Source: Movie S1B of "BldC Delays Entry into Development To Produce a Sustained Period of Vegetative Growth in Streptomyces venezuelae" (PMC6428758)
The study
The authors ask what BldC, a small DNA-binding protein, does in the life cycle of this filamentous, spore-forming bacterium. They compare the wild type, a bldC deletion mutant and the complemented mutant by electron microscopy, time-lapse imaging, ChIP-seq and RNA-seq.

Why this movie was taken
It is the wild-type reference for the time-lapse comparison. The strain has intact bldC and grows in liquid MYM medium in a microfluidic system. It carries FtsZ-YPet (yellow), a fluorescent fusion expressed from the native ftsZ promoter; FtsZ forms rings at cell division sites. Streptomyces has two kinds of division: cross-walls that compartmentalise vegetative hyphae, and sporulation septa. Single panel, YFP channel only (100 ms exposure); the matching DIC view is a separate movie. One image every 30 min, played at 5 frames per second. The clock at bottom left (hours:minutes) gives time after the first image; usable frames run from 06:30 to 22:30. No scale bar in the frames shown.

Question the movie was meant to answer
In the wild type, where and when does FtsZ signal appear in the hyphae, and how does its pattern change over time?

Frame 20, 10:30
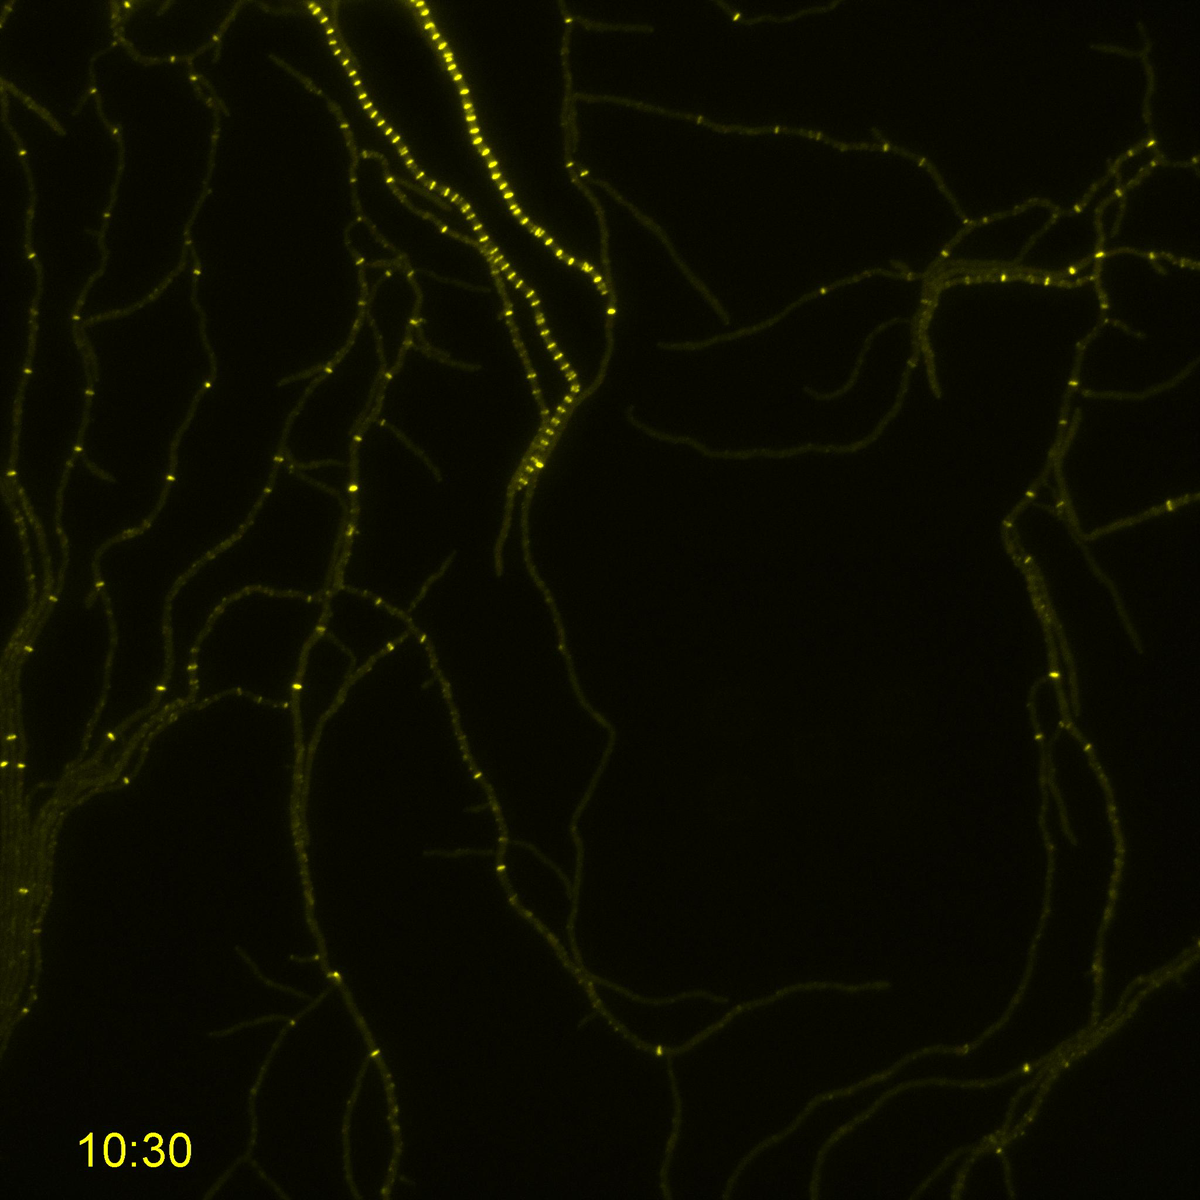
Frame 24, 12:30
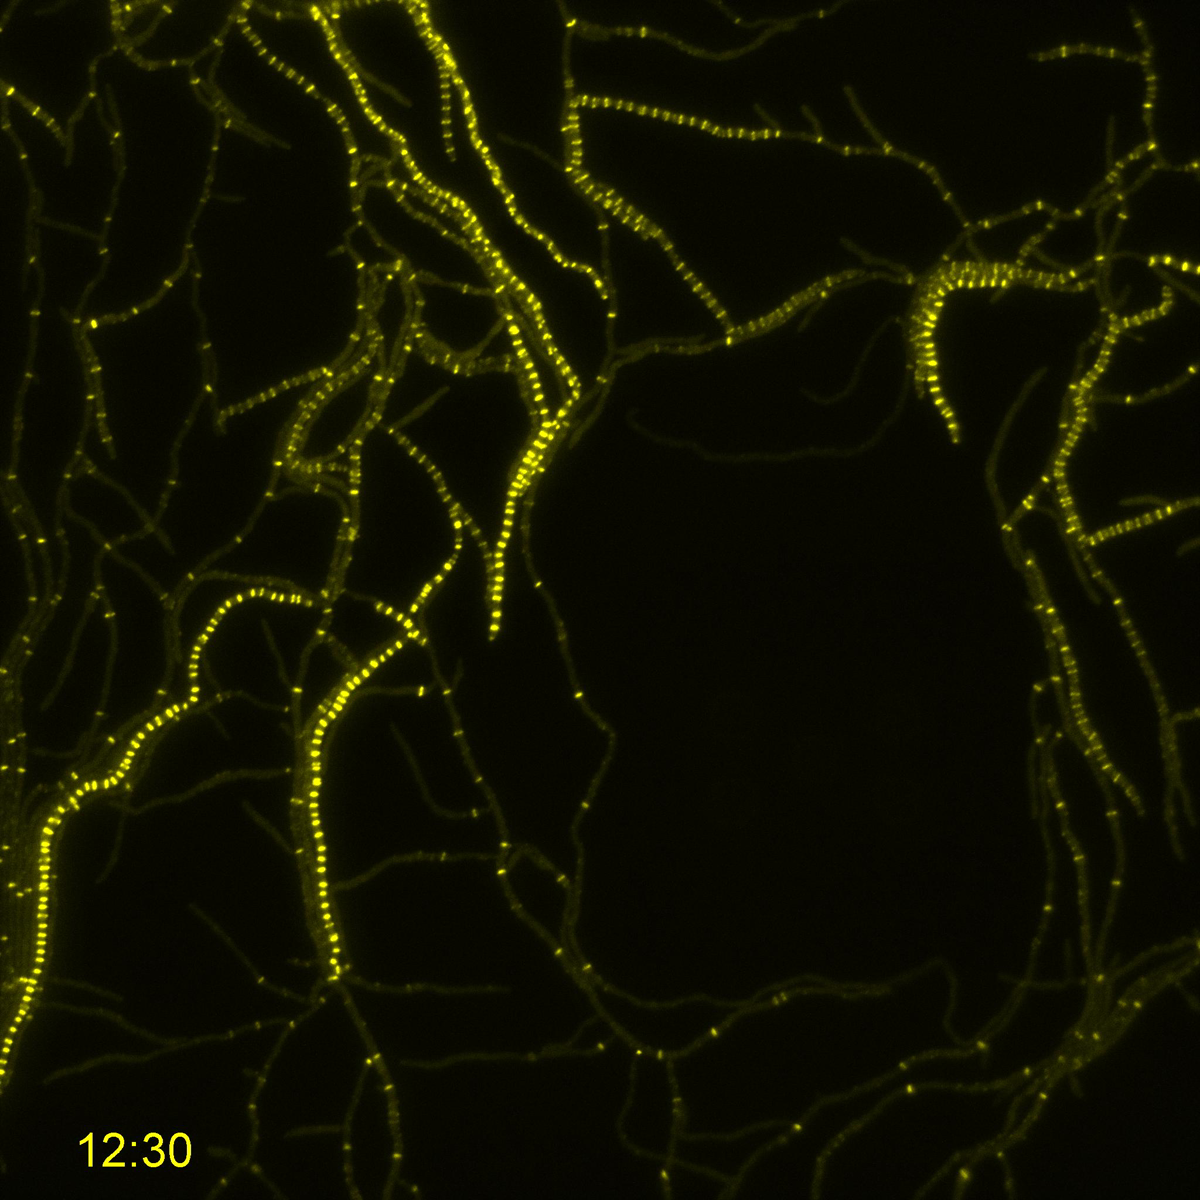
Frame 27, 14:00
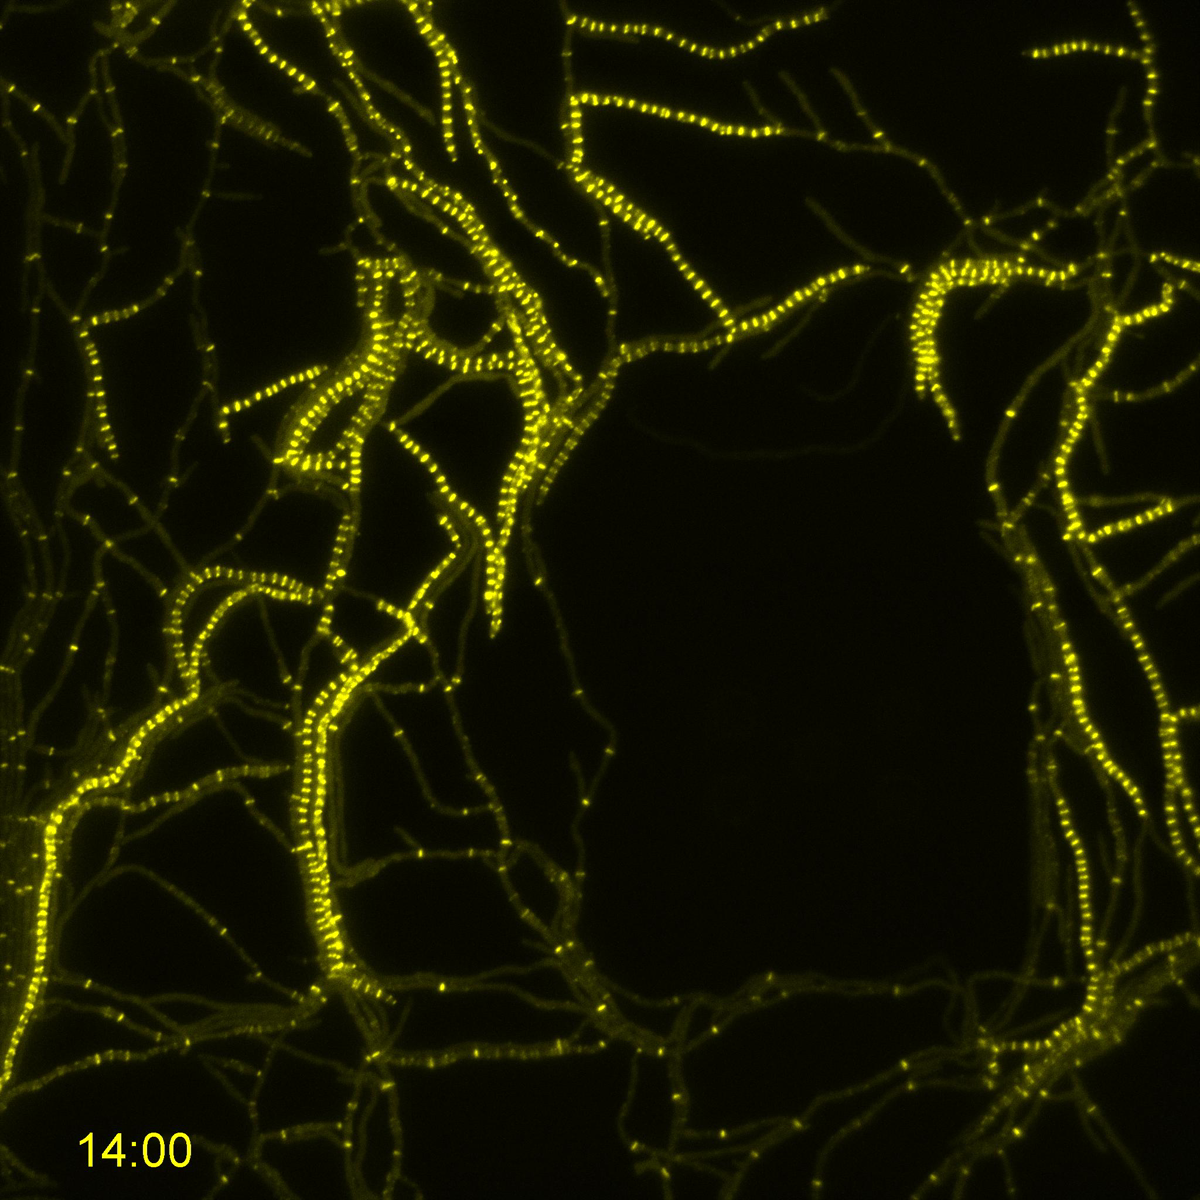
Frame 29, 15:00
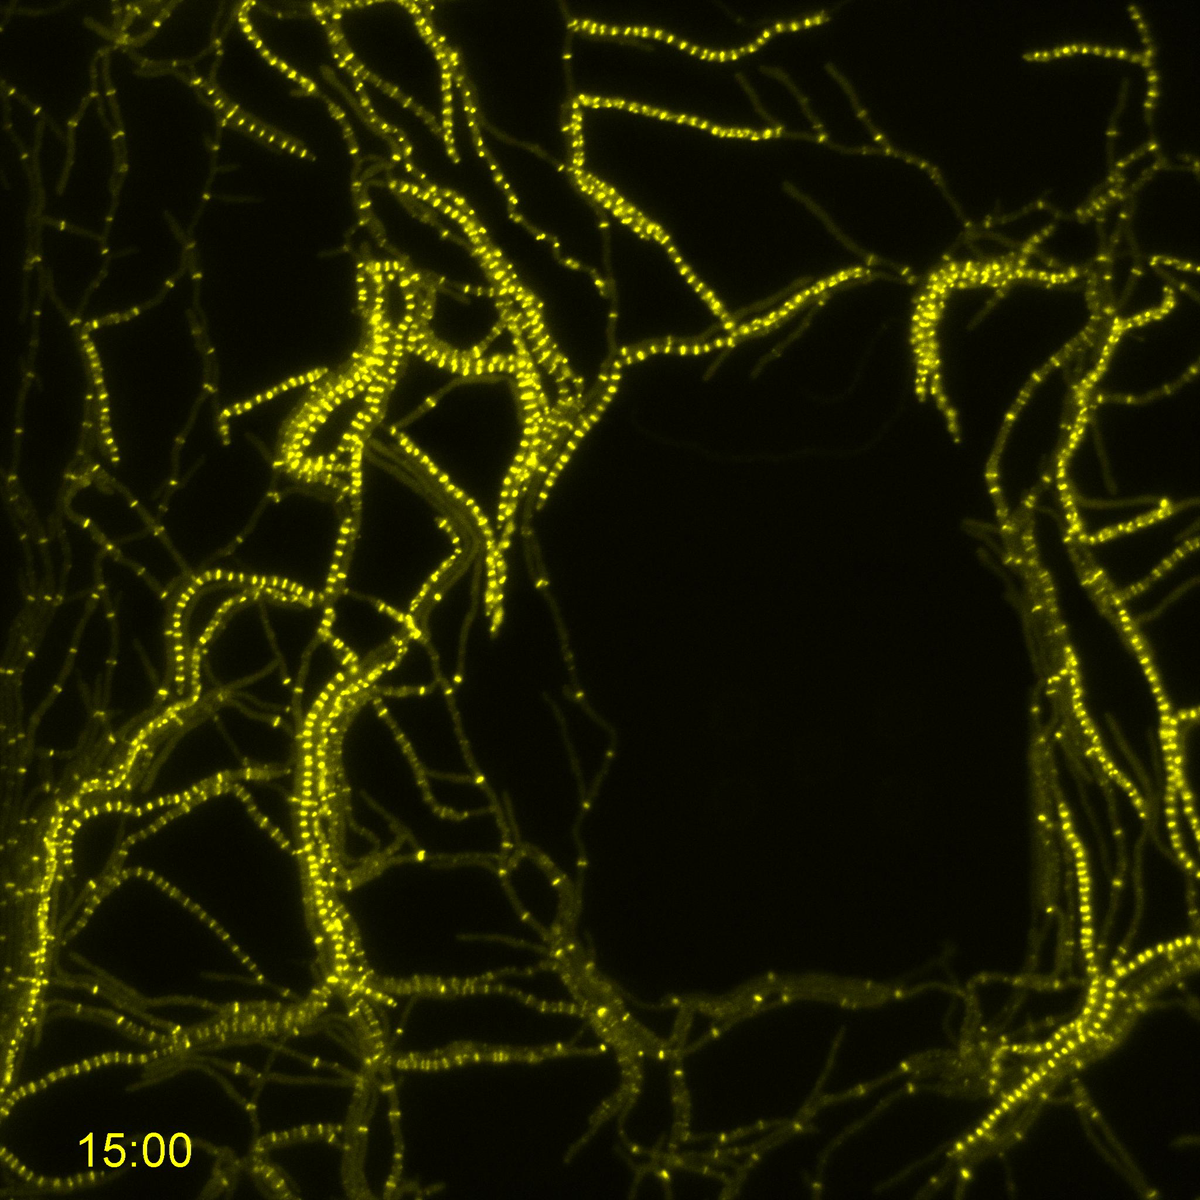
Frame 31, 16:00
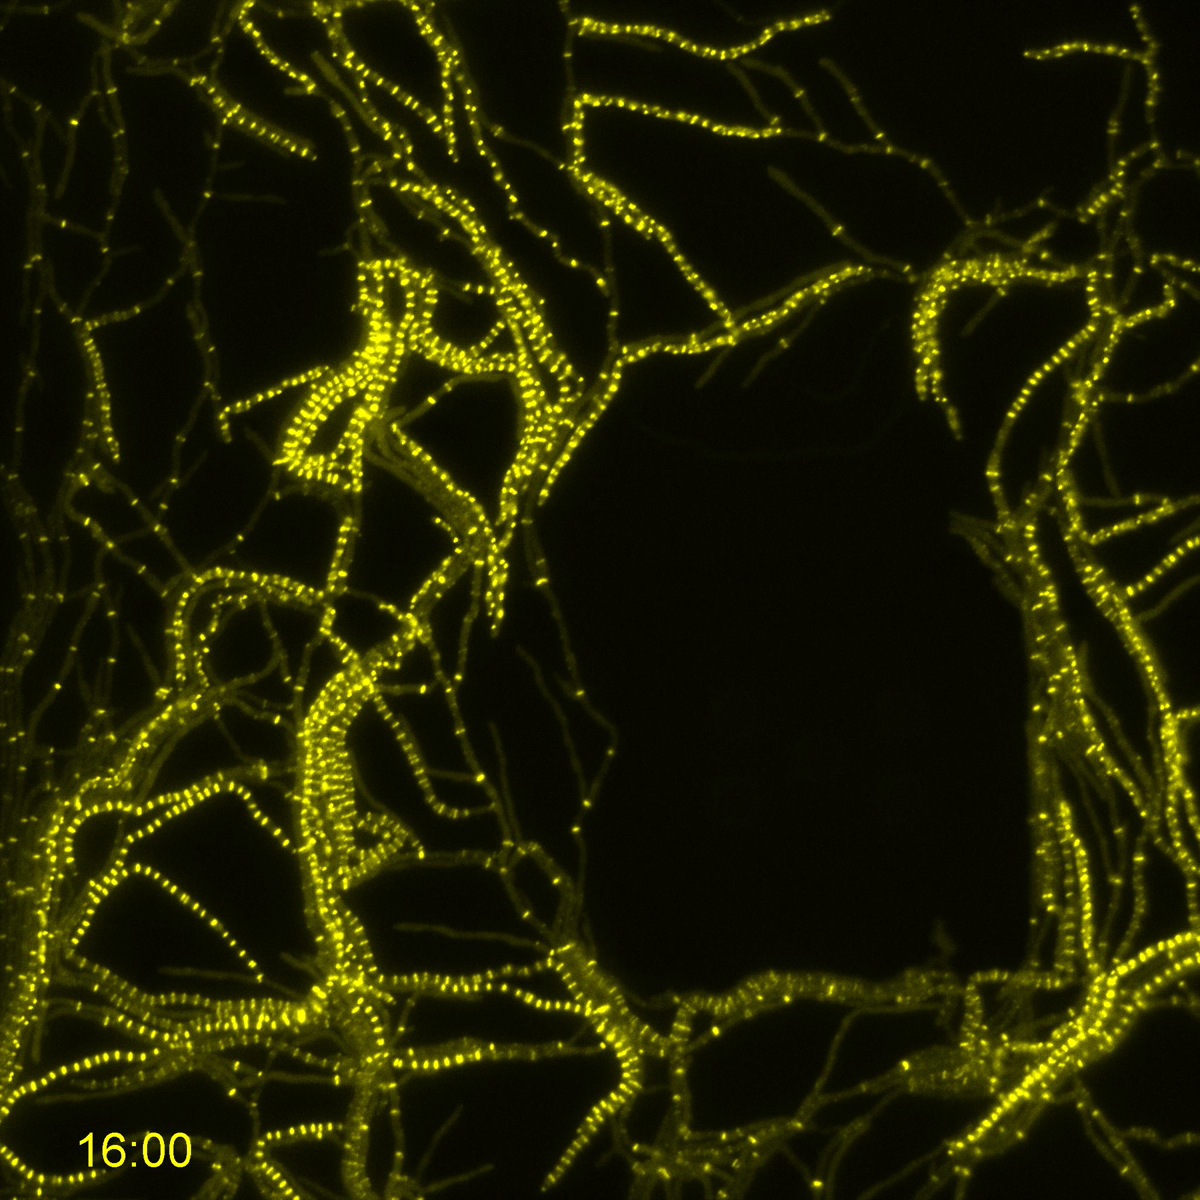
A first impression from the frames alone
Unladdered branches lose nearly all FtsZ-YPet and become ghosts while their neighbours brighten. Seen: the branches carry diffuse FtsZ-YPet at about 10:00-10:30, never form a ladder, and dim stepwise until they are barely visible by 15:00. Hyphae around them brighten under the same exposure. The earlier notes record that DIC keeps them sharp and in place, that they stop growing, and that they later lose contrast. Established: FtsZ loss normally follows ring assembly and septation, and that route is skipped here. Inference: these compartments may have shut down or slowly emptied, either by lysis or by passing contents back to parents that then sporulate. The second option would be resource transfer within the mycelium. Shut-off of synthesis plus bleaching could explain the early part.

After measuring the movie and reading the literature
One walled-off hyphal compartment quietly loses its FtsZ
In one place in one wild-type movie, two branches lying beyond the same division ring stop growing and slowly lose about four fifths or more of their tagged division protein without making spores, while one nearby non-sporulating hypha under the same light keeps its signal; why they do so is untested.

What cannot be tested comes first: the movies hold no viability dye, DNA label or constitutive reporter, so why this compartment fades, and whether it dies, is inference. The event is one apparent compartment in one movie.

What is seen is solid. Both branches named by the first reader fade. The long one falls from 12.2 counts at 10:30 to 3.9 at 15:00 and 1.6 at 17:30; the short one from 10.1 to 4.0 to 2.3. One nearby thin hypha that never ladders stays at 13-17 counts over those hours, so lamp drift and display scaling are not the cause. The branches stay sharp in DIC, and a later hypha crossing them is bright.

Their history adds something. At 07:30 an FtsZ ring appears on the parent hypha, upstream of both branches. They therefore began in one apparent compartment and are not independent replicates. Tips stop at about 09:30-10:00. A ring appears between them at about 11:00. The loss is smooth and even from tip to base, which suits stopped synthesis and turnover better than bursting. Bleaching may help once synthesis has stopped, because the control could be replacing its protein. Slow leakage is also possible.

Several measurements cut against a neat story. The long branch was already dimming before its tip fully stopped. Early half-lives differ, 3.5 against 6.2 h, before converging. DIC contrast rises while fluorescence falls, and its later loss is mostly shared with the control. In the complemented strain one arrested branch fades by 58%, but its neighbour fades by 56%. The mutant field is too crowded to judge.

Dark granules in the short branch from about 16:00 and the absence of regrowth until 22:30 make death plausible. Transfer to sporulating parents is poorly supported: rings intervene, there is no gradient, and the bright ladders at the base look like separate hyphae. The attached parent segment was hidden by glare, so transfer is not excluded.

The source-paper passages read, and Fig. 3A, do not report or recognisably show this. Spent medium flows after three hours, a possible trigger. The nearest paper opened follows the same reporter in S. venezuelae, where arrested tip compartments ladder; segment death is known from dye staining in other species. What remains new is a single timed example, worth repeating with a constitutive reporter and propidium iodide.

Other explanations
Slow leak or slow lysis: fits near-linear loss, no ladder and late granules; against: no step and DIC relief initially rises. About 15%. Needs propidium iodide and a constitutive reporter; cannot be run.
Living dormant hypha with FtsZ switched off and removed: fits preserved outline; overlaps the favoured explanation and cannot be separated from death.
Bleaching as the main cause: the control is flat, but it may be replacing bleached protein, so it excludes general fading, not bleaching once synthesis has stopped. As sole cause with synthesis continuing under 3%; as a contributor, unknown.
Contents returned to a sporulating parent: rings lie upstream and between the branches and there is no tip-to-base gradient; bright ladders at the base look in DIC like separate hyphae growing alongside. The attached parent segment could not be measured under glare, and cross-walls may leak. About 5%.
Focus or drift: local shifts up to 7 px were corrected; DIC stays sharp and a later hypha crossing the ghost is bright. About 2%.
Growth dilution: tips are static during most of the loss, but it could contribute before f19.
Phage: no fast lysis; untested, about 1%.

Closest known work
Nearest opened: PMC8748795 (passages). Same: S. venezuelae, FtsZ-YPet time-lapse, wild-type tip compartments that arrest; Z-rings disassemble after about 2 h; frequent lysis in sepX mutants lacking cross-walls. Differs: there the arrested wild-type tip compartment ladders; here it fades without laddering.
PMC1249576 (passages): live and dead segments within S. antibioticus hyphae by dyes on plates. PMC4990651 (passages): about 1 um permeable/impermeable segments in S. coelicolor. PMC6087738 (passages): dying vegetative zone before differentiation in S. coelicolor. These share death of vegetative mycelium; they differ in using dye-defined death in fixed time points, not FtsZ loss followed in a compartment.
PMC10989842 (passages): S. coelicolor vegetative hyphae did not lyse in a chip.
PMC5680176 (abstract only): damage destroys ftsZ-mutant microcolonies, consistent with cross-walls containing damage.
Left as new: only a timed, measured, ladder-free FtsZ fade in one live wild-type compartment. Seven searches; not exhaustive.

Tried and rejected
Automatic search for sustained signal that vanishes, three YFP movies: in the main movie it recovers the long branch (2,206 px) and part of the short (positive control); the other main-movie hits (each 523 px or less) were not followed up, so other small cases are not excluded. The largest complemented-strain hits inspected looked like moved hyphae; the printed list was cut off, so mutant hits were seen only as an overlay.
First trace without local tracking slipped off late; replaced (then 22).
Late DIC loss as proof of emptying: rejected, largely shared by control.
Possible second ghost by the lower edge: overgrown by ladders, cannot be judged.
Faint yet growing hyphae in the bldC movie (3.9 counts in the one measured) show low FtsZ-YPet does not itself mean dead or empty; display scaling between movies may differ.
Earlier draft claims that the two branches fade "in step" and that bleaching is excluded were dropped.

